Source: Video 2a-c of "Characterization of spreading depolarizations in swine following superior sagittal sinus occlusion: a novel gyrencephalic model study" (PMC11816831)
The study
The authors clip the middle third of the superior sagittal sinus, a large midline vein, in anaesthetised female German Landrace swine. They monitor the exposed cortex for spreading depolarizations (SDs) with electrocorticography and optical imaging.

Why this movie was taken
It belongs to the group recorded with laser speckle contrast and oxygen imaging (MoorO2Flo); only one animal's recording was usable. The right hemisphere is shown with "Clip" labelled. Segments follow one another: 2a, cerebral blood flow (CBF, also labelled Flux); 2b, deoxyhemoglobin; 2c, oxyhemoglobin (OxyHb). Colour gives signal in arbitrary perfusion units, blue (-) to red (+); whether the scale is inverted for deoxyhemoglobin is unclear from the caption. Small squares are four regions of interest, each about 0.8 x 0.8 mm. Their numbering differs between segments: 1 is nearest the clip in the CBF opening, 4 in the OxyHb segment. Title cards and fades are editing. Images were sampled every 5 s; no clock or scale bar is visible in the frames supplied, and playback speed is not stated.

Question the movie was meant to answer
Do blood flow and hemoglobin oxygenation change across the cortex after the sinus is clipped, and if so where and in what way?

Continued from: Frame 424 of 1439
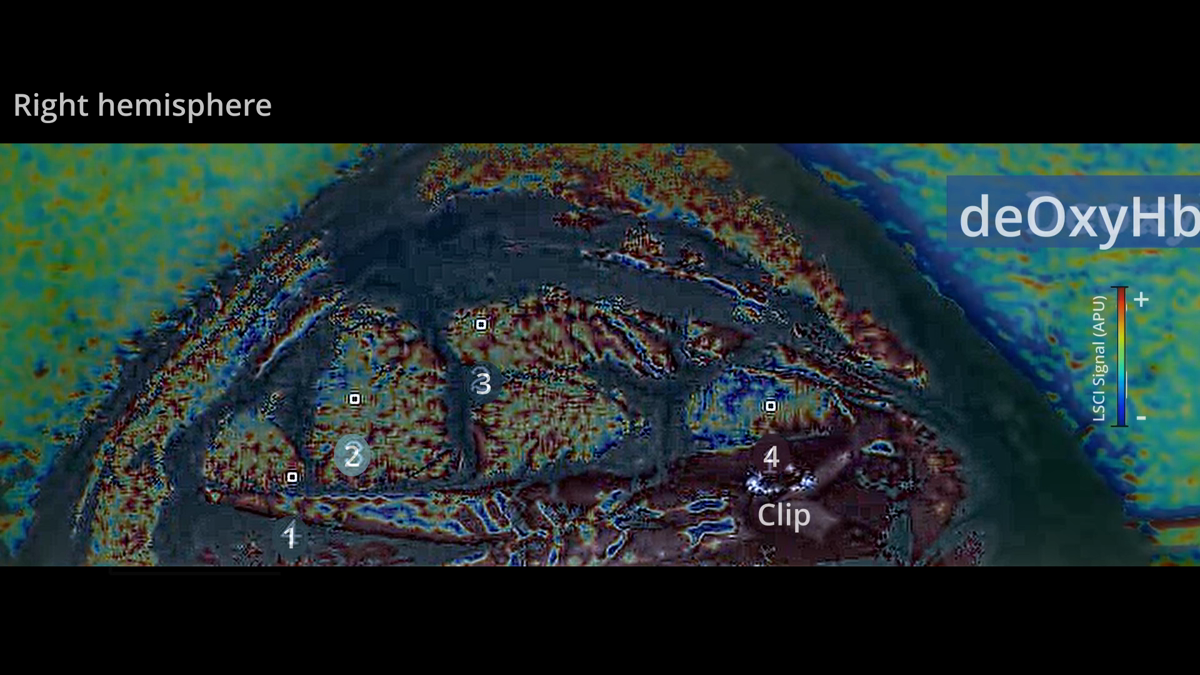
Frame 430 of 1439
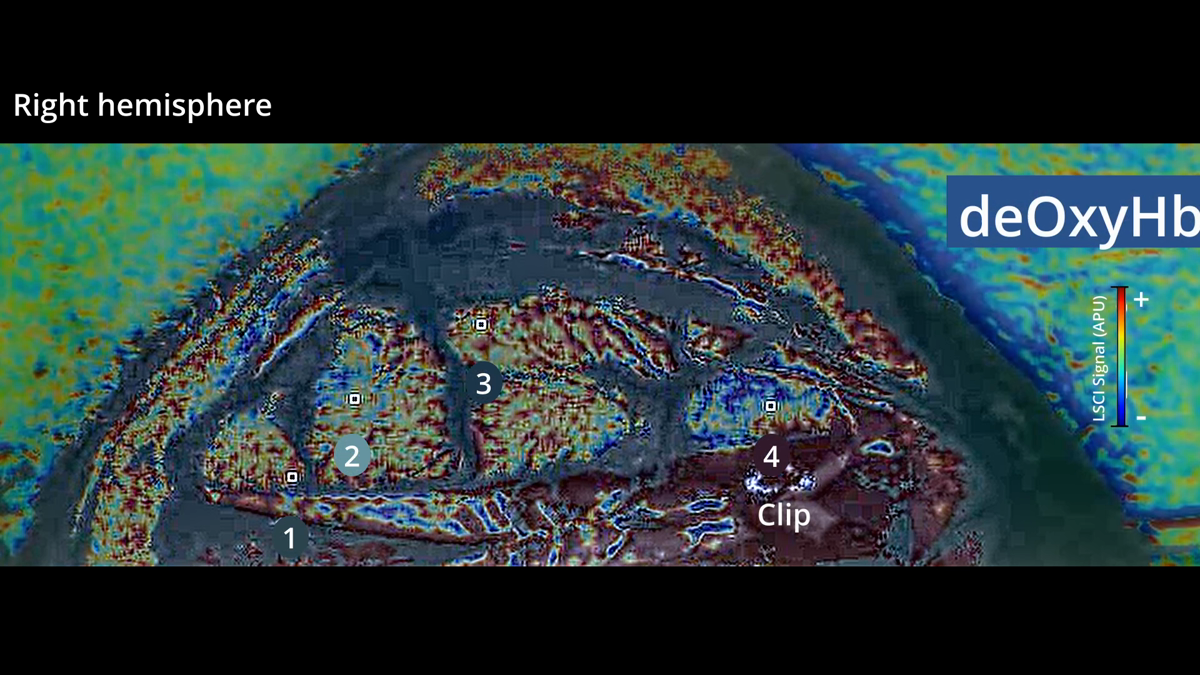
The cortex around region 4 completes its deoxyhemoglobin fall toward the far and lateral edges. The measurement site now lies inside the low patch, and the far side drops fastest while the side facing region 3, which changed first, is already nearly at its floor. That order suggests a front crossing the gyrus rather than the whole territory changing at once, as a spreading depolarization's dilation of successive arterioles would probably do.

The neighbouring territories do not join it. The lateral part of region 2 looks low beside its surroundings, but it has been so since the map appeared and it does not fall further here; regions 3 and 1 and the medial gyrus also hold their mottled level. A body-wide change in arterial oxygen should have moved them as well. Whether the change is washout or deoxygenation still depends on the scale's direction.

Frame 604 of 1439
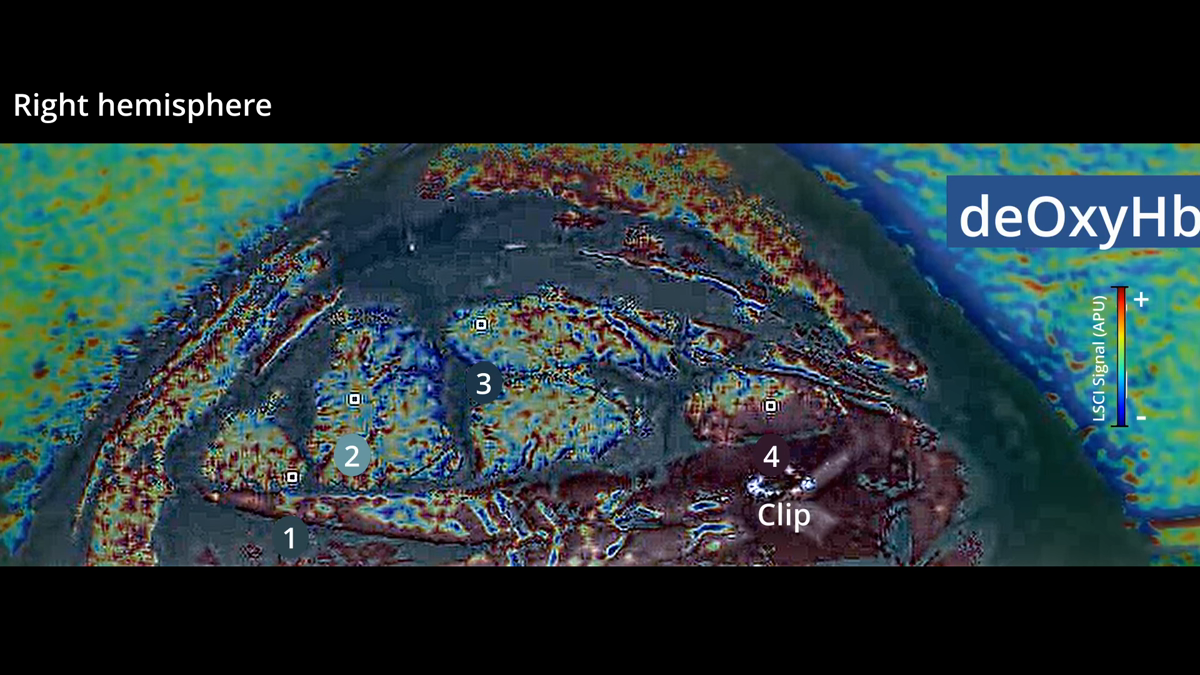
The cortex now carries an oxygenation wave along the path the hyperaemia took. Region 4's low-scale deoxyhemoglobin signal retreats, lingering longest at its lateral edge. After a gap, the gyrus holding region 3 drops abruptly, most strongly at first at the end facing region 4. The low zone then shifts toward region 3's site and largely clears there as signal falls in region 2's lateral cortex and along its border with region 3.

If this segment replays the same event, low deoxyhemoglobin accompanies high flow. That favours a non-inverted scale and washout: dilated arterioles probably deliver oxygen faster than the depolarized tissue consumes it. No rise in deoxyhemoglobin comes just ahead of the front at region 3, so delivery does not visibly lag demand there. The medial parenchyma beside region 3 drifts down slowly over the whole interval, as parts of region 2 do, but no front crosses it, again suggesting a mainly lateral route.

Tissue around region 4, especially toward the clip, ends high on the scale. The site had also read high before the fall reached it, so this may be largely a return to its starting level; greater extraction or venous pooling could add to it.

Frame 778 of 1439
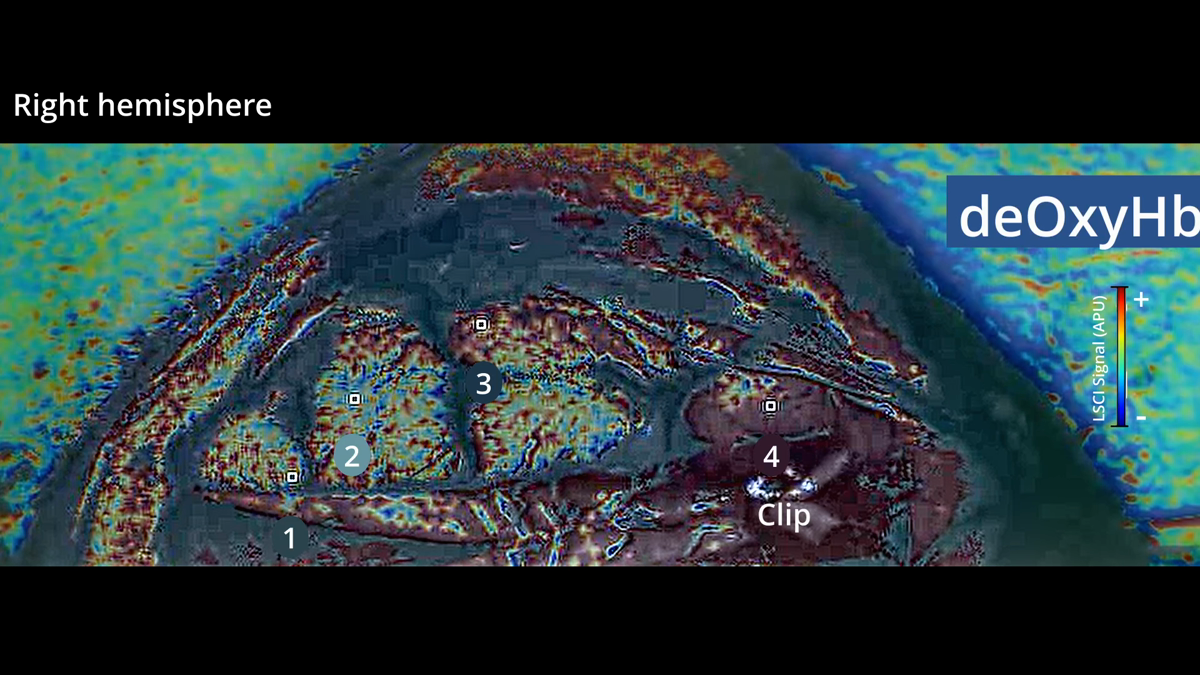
The depolarization-like wave completes its route through the cortex and leaves a second, slower oxygenation change behind it. Deoxyhemoglobin falls sharply across region 2's lateral cortex, including the measurement site, and recovers quickly as region 1's territory drops in turn, about as deeply but more briefly. The response therefore fills the farthest territory, which the flow segment caught only at its near edge.

Deoxyhemoglobin ends higher where the wave has passed: around region 4, next across region 3's lateral gyrus near the site, and more modestly along region 2's lateral edge. Region 1 only returns to about its earlier level. In another pig study, the hyperaemia of spreading depolarization was followed by a mild, long-lasting oligaemia (PMC6572820); probably, vessels constrict while ion pumping keeps oxygen use high, so extraction outpaces delivery. Pooled venous blood could add to the rise, especially near the clip. The flow segment may simply have ended too early to show any such oligaemia.

Late in the interval deoxyhemoglobin dips and then steps up almost together in regions 1, 2 and 3 and in the medial gyrus. No front crosses them, so a systemic or measurement change overlies the wave's aftermath here.

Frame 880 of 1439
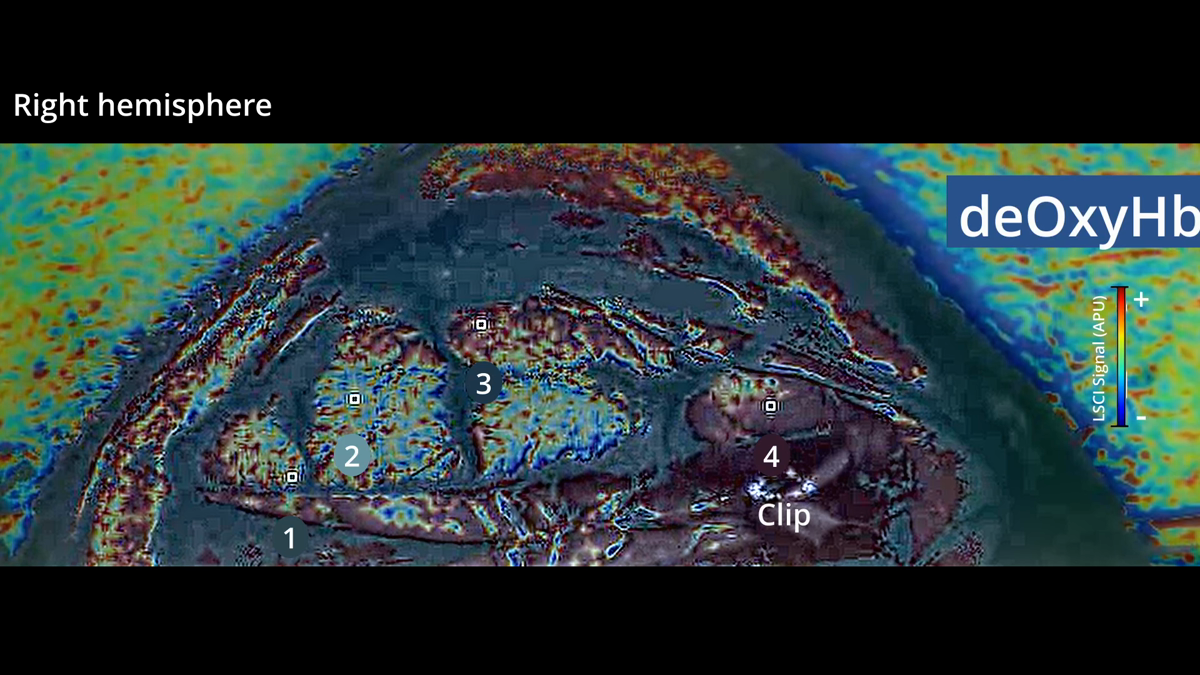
The cortex holds part of its post-wave rise in deoxyhemoglobin while neighbouring tissue drifts the other way. Signal stays high in region 3's lateral gyrus, along region 2's lateral edge, and on the lateral and region 3-facing parts of region 4. It eases around region 4's site and toward the clip, so extraction may be relaxing there first. Region 1's territory hardly changes overall, with only patchy increases at its margins. A lasting rise is therefore clear at regions 4 and 3 but doubtful at region 1; vasoconstriction or pooled venous blood could maintain it.

The medial parenchyma beside region 3 instead drops gradually, as does the central and medial part of region 2. There, delivery may be gaining on extraction, or blood volume may be falling, perhaps as venous drainage reroutes. With no moving front, a second depolarization is unlikely. Because signal outside the exposed cortex rises slowly over the same period, systemic or measurement drift could contribute, though it would not readily produce opposite directions.

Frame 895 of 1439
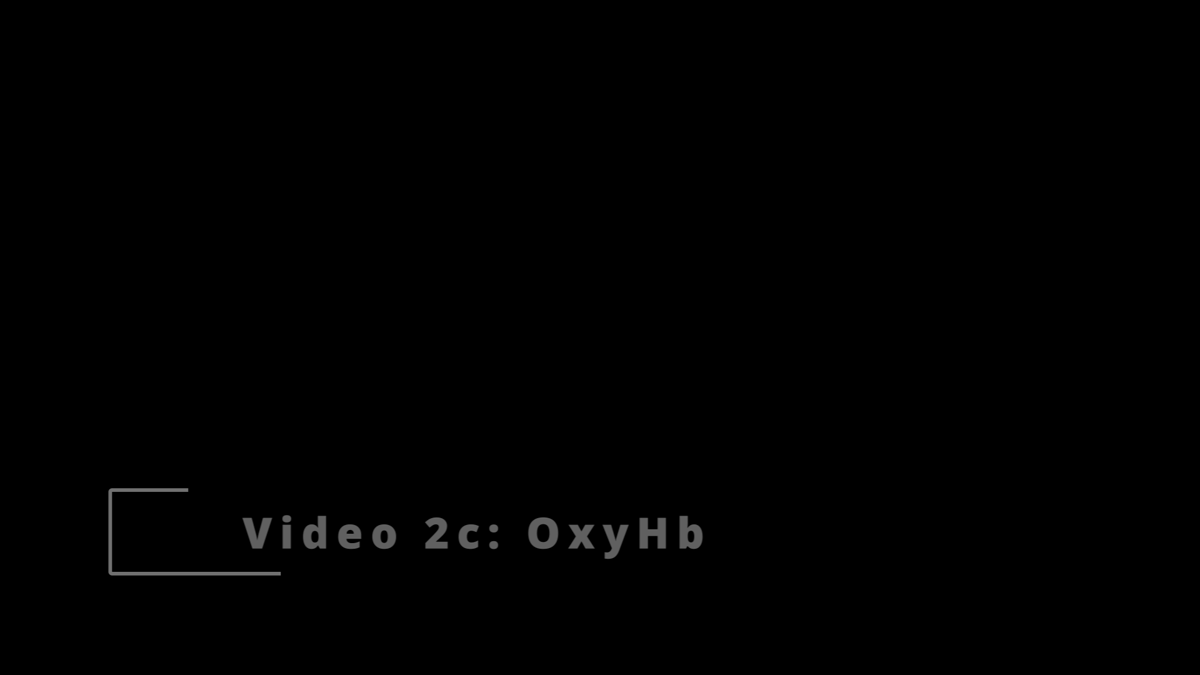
The cortex is out of view again: the deoxyhemoglobin segment has ended and a title card introduces oxyhemoglobin, so no physiological change can be read here. The record stopped with deoxyhemoglobin still high around region 4 and along the lateral strip the wave had crossed, so whether that slow change recovers remains unknown.

Oxyhemoglobin can help separate the explanations left open. If dilated arterioles washed deoxyhemoglobin out during the wave, oxyhemoglobin should rise in the same territories and in the same order, from region 4 through 3 and 2 toward 1. That would also support a non-inverted deoxyhemoglobin scale. Afterwards, a fall in oxyhemoglobin where deoxyhemoglobin rose would favour extraction outpacing delivery, probably through vasoconstriction, whereas a rise in both would favour retained blood. A mixture is possible near the clip, where congestion could add volume while slow transit lowers saturation.

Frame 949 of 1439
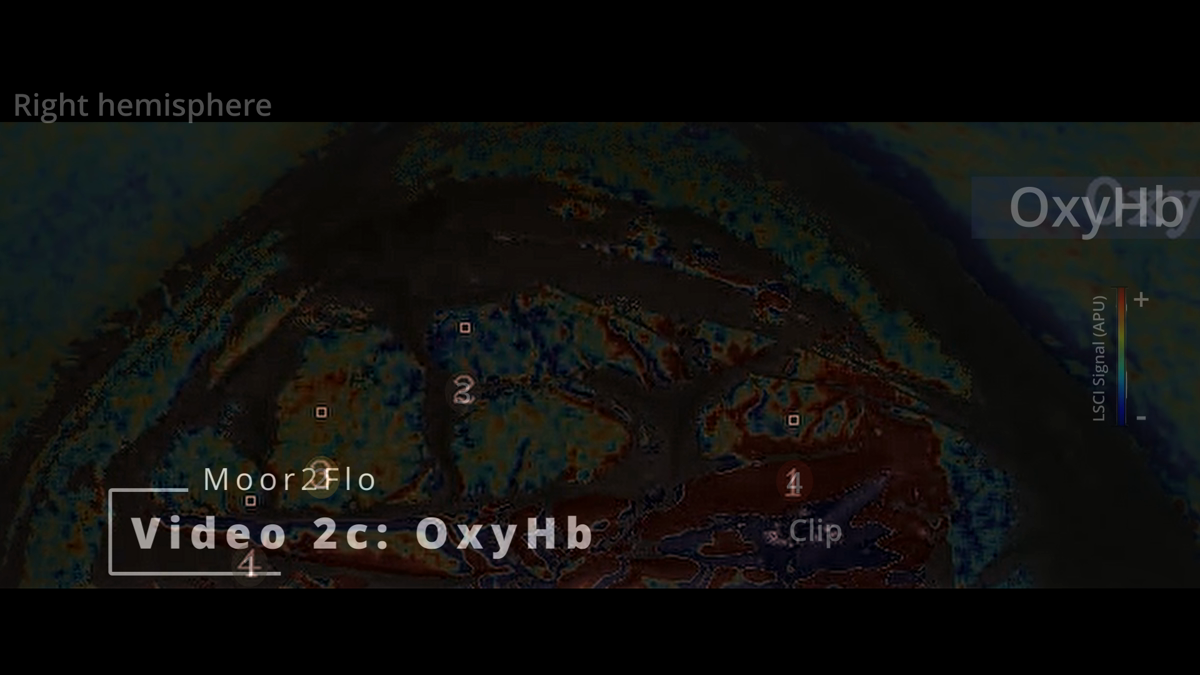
The cortex comes back into view as an oxyhemoglobin map, but only one faint image of it exists so far, so no oxygenation change can be read. Oxyhemoglobin rises with saturation and also with the amount of blood present.

The starting pattern is uneven. The lateral gyrus holding region 3 reads mostly low near the measurement site and higher toward region 4, region 2's territory is mottled in the middle range, and high streaks run around region 4. If the recording replays, those streaks could belong to the early washout there, but they could equally be a fixed vessel pattern. High signal toward the clip could reflect blood-rich tissue, so it does not show good oxygenation.

The large vessels again stand out as dark bands. Because they do so in both hemoglobin maps, failed estimation over dense blood now explains them better than an inverted deoxyhemoglobin scale. I keep 4 nearest the clip, although both numberings overlap again.

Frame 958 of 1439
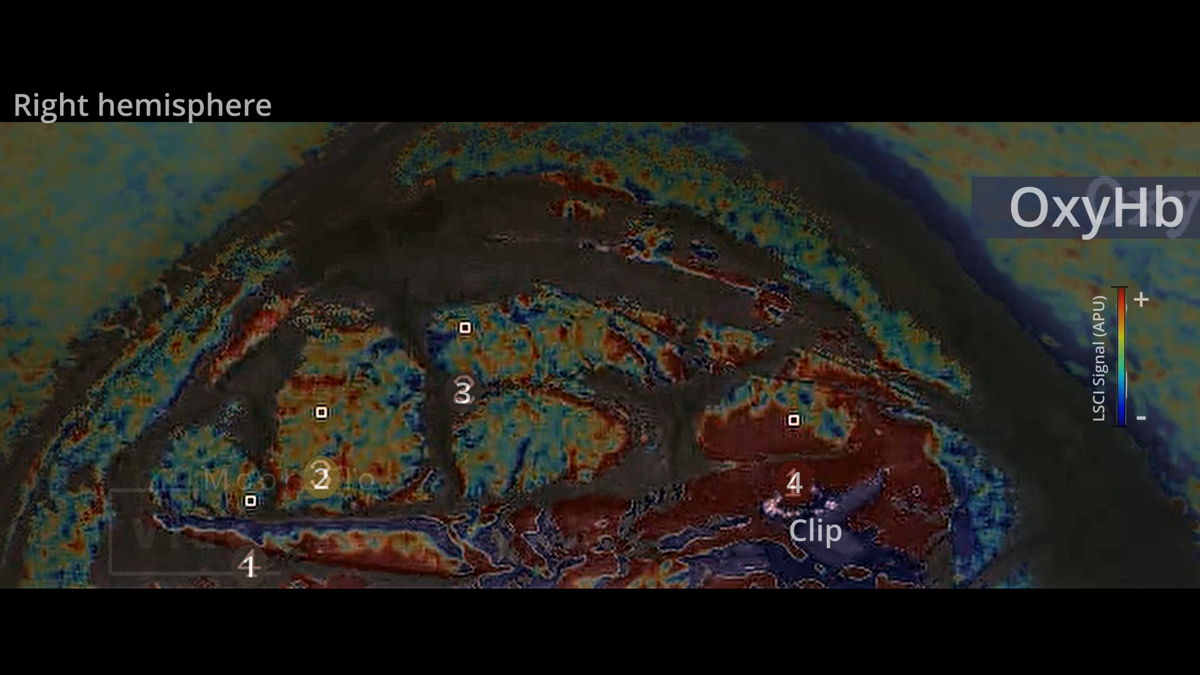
The cortex around region 4, beside the clip, begins to gain oxyhemoglobin in the territory where the flow rise and deoxyhemoglobin fall first appeared. Scattered high streaks give way to a continuous high patch, which fills the part of the territory toward the midline and regions 2 and 3 and reaches the measurement site. The opposite, lateral edge stays mottled. Fade-in brightens everything but would not change the pattern this locally.

The clip is displaced for a moment and settles in a new position during this interval, just as it did in the flow segment while region 4's hyperaemia was building. The oxyhemoglobin map therefore very probably replays the same recording as the flow map. Opposite changes in the two hemoglobins then favour washout: dilated arterioles probably deliver more oxygen than the tissue extracts. Simple blood pooling should raise both, and an inverted deoxyhemoglobin scale becomes less likely. The rise is still brief, so its persistence and spread to region 3 remain the test.

The low signal I noted near region 3 waxes and wanes and so was probably fluctuation, while region 4's early streaks now look less like a fixed vessel pattern.

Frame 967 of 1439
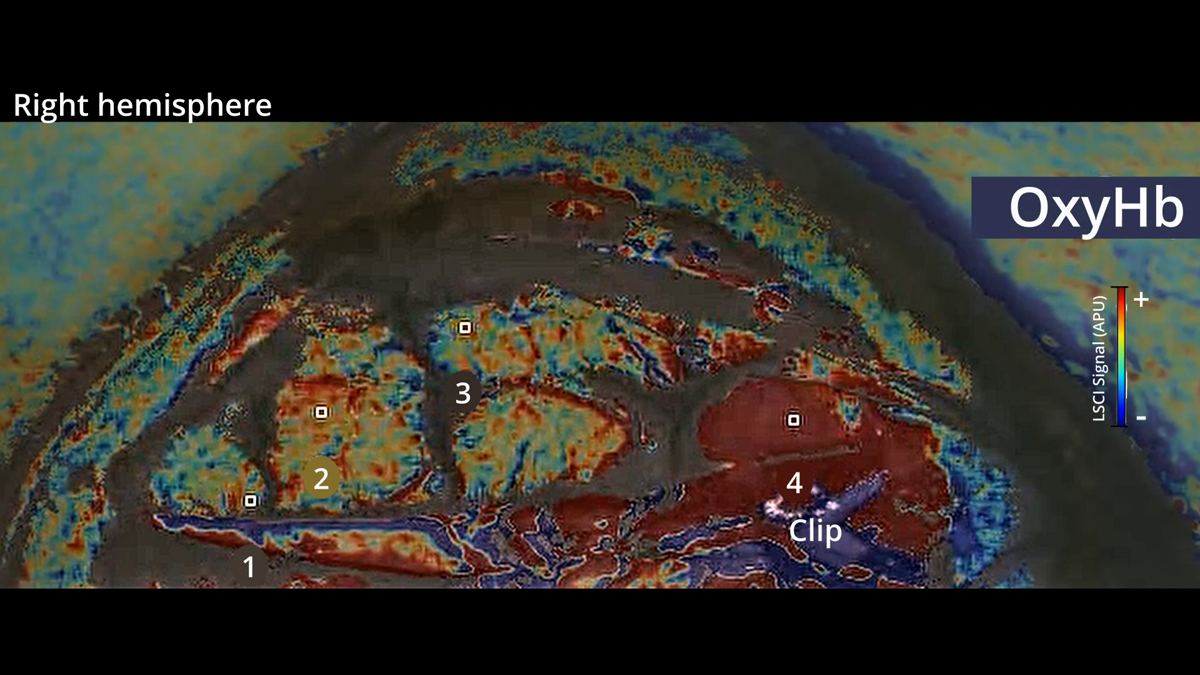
The cortex beside the clip completes its oxyhemoglobin rise. The high signal sweeps from the midline side of region 4's territory toward its lateral edge, leaving only a small lower patch on the side away from region 3. The hyperaemia also extended laterally here, so a depolarization front recruiting successive arterioles probably explains the rise better than static venous pooling, especially since deoxyhemoglobin fell in the same territory.

Region 2's cortex also reads higher at the end of the interval, but the medial gyrus, region 1 and the gyrus holding region 3 flicker upward with it. A change shared by territories so far apart is more likely measurement fluctuation or a body-wide oscillation than a local delivery increase in region 2. The tissue at region 3's site remains mixed, so the main wave has not arrived there.

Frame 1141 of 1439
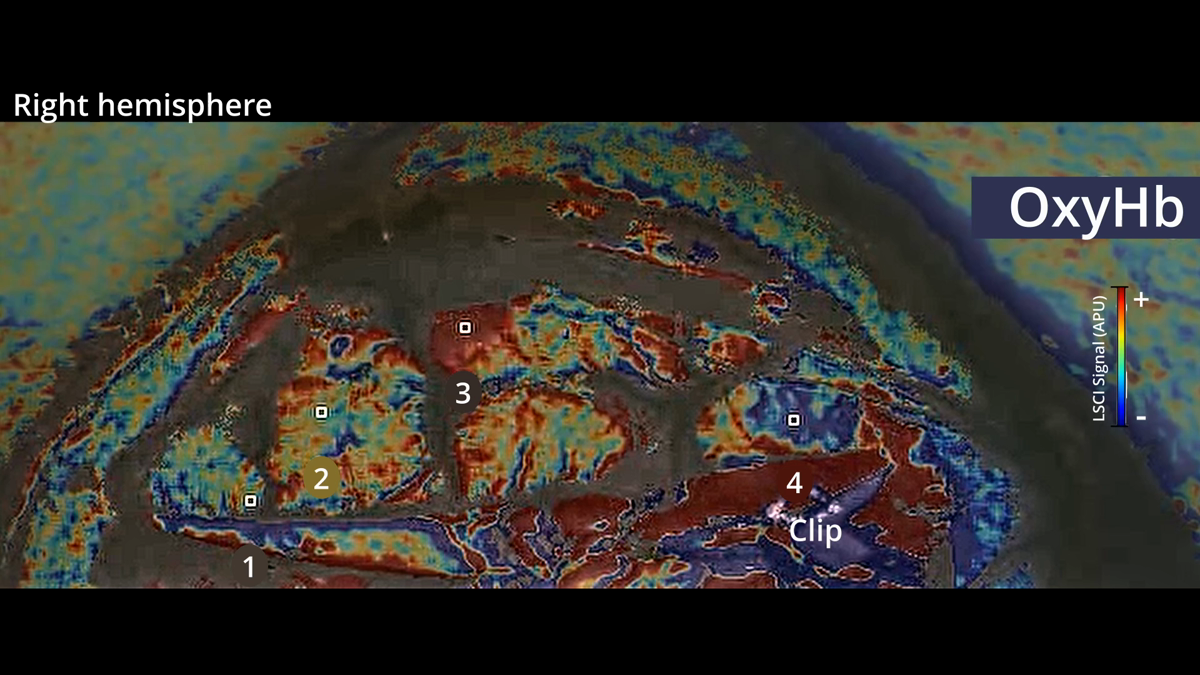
The cortex now carries the oxyhemoglobin wave into region 3's gyrus and leaves region 4 short of oxygenated blood. Around region 4, the rise clears first on the side facing region 3, lasts longest on the far and lateral side, then gives way to a deepening low around the measurement site. In region 3's gyrus, a sharp front enters from the end facing region 4, fills the gyrus past the site, then clears from behind. Leading and trailing edges move the same way, as expected if each stretch of arterioles dilates briefly as a depolarization passes.

The route matches the flow rise and deoxyhemoglobin fall, strongly favouring washout and a non-inverted deoxyhemoglobin scale. Region 4's late pattern, low oxyhemoglobin with high deoxyhemoglobin if the segments replay one event, probably means extraction outpaces delivery; I gave venous pooling too much weight there, since pooling alone should not lower oxyhemoglobin.

Region 3's gyrus dips somewhat before the front, but the medial gyrus, region 1 and tissue outside the brain dip with it, so this is not evidence of early constriction. The medial gyrus is not untouched: its edge facing region 2 gains oxyhemoglobin as region 3 peaks and keeps it, while the rest changes only patchily. The main front still stays lateral.

